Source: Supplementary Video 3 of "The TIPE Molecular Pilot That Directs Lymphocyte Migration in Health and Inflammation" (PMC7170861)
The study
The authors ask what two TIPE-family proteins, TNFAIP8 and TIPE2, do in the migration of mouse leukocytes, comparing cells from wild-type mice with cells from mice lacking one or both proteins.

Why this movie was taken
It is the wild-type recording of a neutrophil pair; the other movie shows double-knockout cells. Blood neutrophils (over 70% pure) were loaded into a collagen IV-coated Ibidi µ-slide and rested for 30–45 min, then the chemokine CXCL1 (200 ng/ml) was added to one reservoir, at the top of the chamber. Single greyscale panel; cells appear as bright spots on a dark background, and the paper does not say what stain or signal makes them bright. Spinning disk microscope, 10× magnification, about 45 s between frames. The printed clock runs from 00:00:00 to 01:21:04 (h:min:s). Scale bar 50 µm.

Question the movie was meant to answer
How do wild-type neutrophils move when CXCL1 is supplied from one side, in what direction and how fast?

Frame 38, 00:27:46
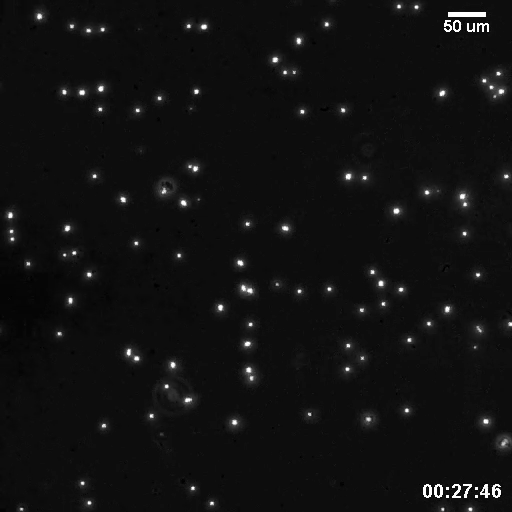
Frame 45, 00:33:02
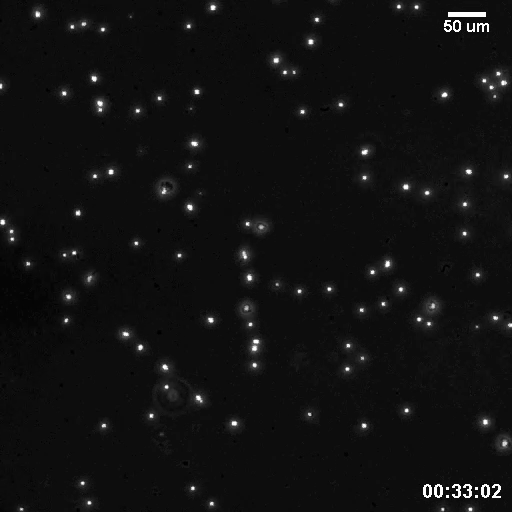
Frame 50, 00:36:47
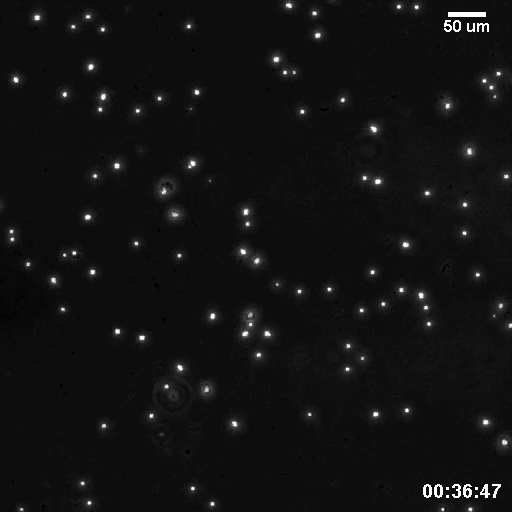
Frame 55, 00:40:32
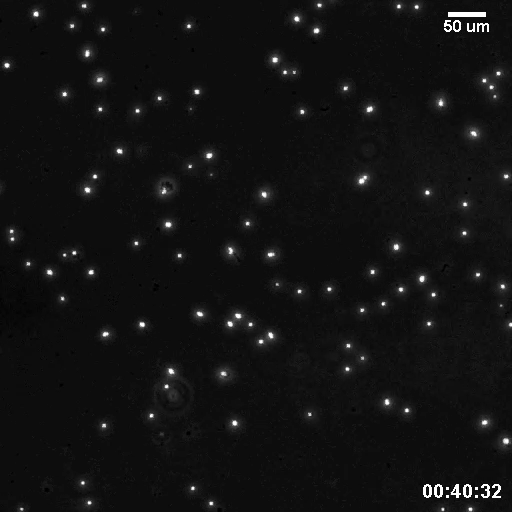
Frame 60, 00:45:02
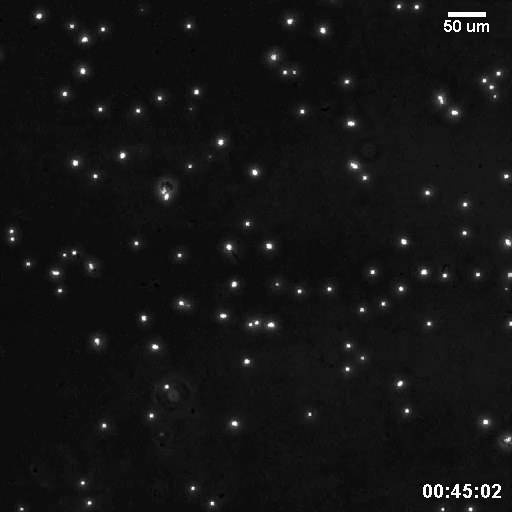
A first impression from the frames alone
One neutrophil crawls across the gradient for over half an hour, then makes a U-turn, with almost no net climb. Seen: following positions through the sheets, what looks like one continuous cell moves sideways by roughly 200 µm from about 29 to 63 min. It then reverses beside a static group and goes back about 50 µm, ending within about 35 µm of its starting height. The notes treated this as shorter runs. Inference: it is strongly motile and persistent yet ignores the supposed cue. Over the same time, drifting bodies nearer mid-field and the top rose at about 3-4 µm/min. If the flow also exists here, this adherent crawler was not swept along. That makes simple carriage a weaker explanation for the climb of other attached crawlers.

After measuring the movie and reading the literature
One neutrophil crawled sideways, ignoring the chemokine direction
In a wild-type neutrophil movie where most cells crawl up toward a chemokine, one cell crawled about 210 µm sideways in 36 minutes, turned back beside three immobile spots, and climbed little while free specks in the same third of the picture drifted steadily upward.

Limits first: this is one cell in one movie. Its identity, its attachment and the gradient around it cannot be tested here, and the drift comparison with the knockout movie failed.

Wild-type mouse neutrophils were filmed with CXCL1 supplied from the top. The first reader saw one cell crawl across the field, turn back and gain little height, and argued that it ignored the cue and was not swept by flow.

The path is real. Frame-by-frame tracking follows one isolated cell from frame 38 to 108, with no other moving cell close enough to be confused with it. In 36 minutes it moved 211 µm sideways and 23 µm up. Between frames 60 and 83 it lost 33 µm of height. It turned beside three immobile spots, went back 53 µm, then turned up again, ending 35 µm above its start.

It is extreme here. Motile wild-type tracks rise at a median 2.4 µm/min, and no other wild-type track went further than 151 µm sideways in as many frames. Poor climbing alone is less rare: 5 of 42 other wild-type tracks and 49 of 85 knockout tracks. Early and late orientation of wild-type tracks correlate (rho 0.54, n = 27), so some differences last. Against this, 3 of the 6 tracks that oriented worst early did well later, and the tracks are fragments. This cell is also faster than 48 of 51 others, which leaves a contaminating cell possible, purity being only above 70%.

Drift exists. In the lower third 11 of 12 straight speck tracks moved up, median 6.0 µm/min; shuffling the frames abolished them. The nearest specks passed 76-128 µm from the cell. The cell moved across, and for 17 minutes against, that direction, so simple carriage does not explain its path. Whether flow helps other cells climb is untested: it could bias steering or reshape the gradient.

The turn beside the static spots has no demonstrated cause: sharp turns followed 14% of 29 such encounters, against 8% at random points.

The paper's Supplementary Figure 1e already plots wild-type neutrophils with directionality near zero or below, though not this path. The nearest paper opened, PMC5789854, shows human neutrophils dispersing in IL-8 mazes. What is left as new is one long sideways path on an open surface.

Best reading, about 70%: a persistent, weakly oriented neutrophil at the tail of known variation. The upward drift in the wild-type movie is the more useful caution for the assay.

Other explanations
1. Contaminating leukocyte: about 18%. For: purity only >70%, no label in the frames, faster than 48 of 51 other tracks. Against: ordinary spot size and brightness; speed within the paper's plotted neutrophil range of about 3-9 µm/min. Cannot be tested.
2. Gradient locally weak or disturbed by flow: about 8%. For: drift is fastest in the lower third. Against: 7 motile tracks there rise at median 2.33 µm/min, like the middle and top (2.36, 2.64; these 7 may include pieces of this cell).
3. Identity swap: about 2%; no other moving cell close enough.
4. Sideways carriage by flow: about 2%. Lower specks have vx median 0.76 µm/min; the cell made 171 µm sideways in frames 54-85 (24 min), then reversed.
5. Turn caused by touching the static group (separate question): turns over 120 degrees in 14% of 29 wild-type encounters against 8% at random points, medians 37 and 32; knockout 19% against 24%. No clear excess, too few to exclude a small one.
Wider claim, that flow is a weaker explanation for the climb of other cells: not established by one cell. Flow may bias steering, move weakly attached cells or reshape the gradient. The control comparison failed: in the darker knockout movie the speck test gave 3 straight tracks against 0 shuffled at one threshold and 61 against 46 at a lower one, against 20 and 0 in the wild-type movie. Drift there is not measurable.

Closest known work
Nearest, PMC5789854 (opened): human neutrophils in mazes given IL-8 or C5a disperse with low directionality; its introduction cites movement toward and away from IL-8. Same: a CXCR2 ligand (established knowledge) and exploration off the gradient axis. Differs: human cells, confined channels, population pattern. Left as new: only one mouse cell on an open surface, among neighbours that mostly climb.
PMC8653704 (opened): review of reverse migration, including persistent movement away from IL-8. Differs: down the gradient, not across.
PMC3897492 (opened): back-and-forth turns between opposing IL-8 and LTB4 gradients. Differs: two imposed gradients.
PMC3118187 (opened): µ-slide chamber paper; defines the migration index perpendicular to the gradient and warns that air bubbles induce flow. Differs: slow adherent cells, 24 h.
PMC8595366 (not opened, abstract): strongly polarized neutrophil-like cells resist new receptor input, a possible reason for persistence.

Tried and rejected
Identity exchange: rejected. Stage drift: rejected. No drift in the lower third: rejected. A looser speck tracker gave 260 mostly noisy tracks; replaced by a stricter one with a shuffled control. Turning caused by static spots: no clear excess. Drift in the knockout movie: tried at two lower thresholds, little or no better than shuffled. The automatic track of this cell broke at frames 53-54, so the earlier count of 2 of 16 active wild-type tracks with climb <=25 µm used only its second half; the counts above exclude it. Position, brightness or speed as the cause of the lasting differences: not supported.

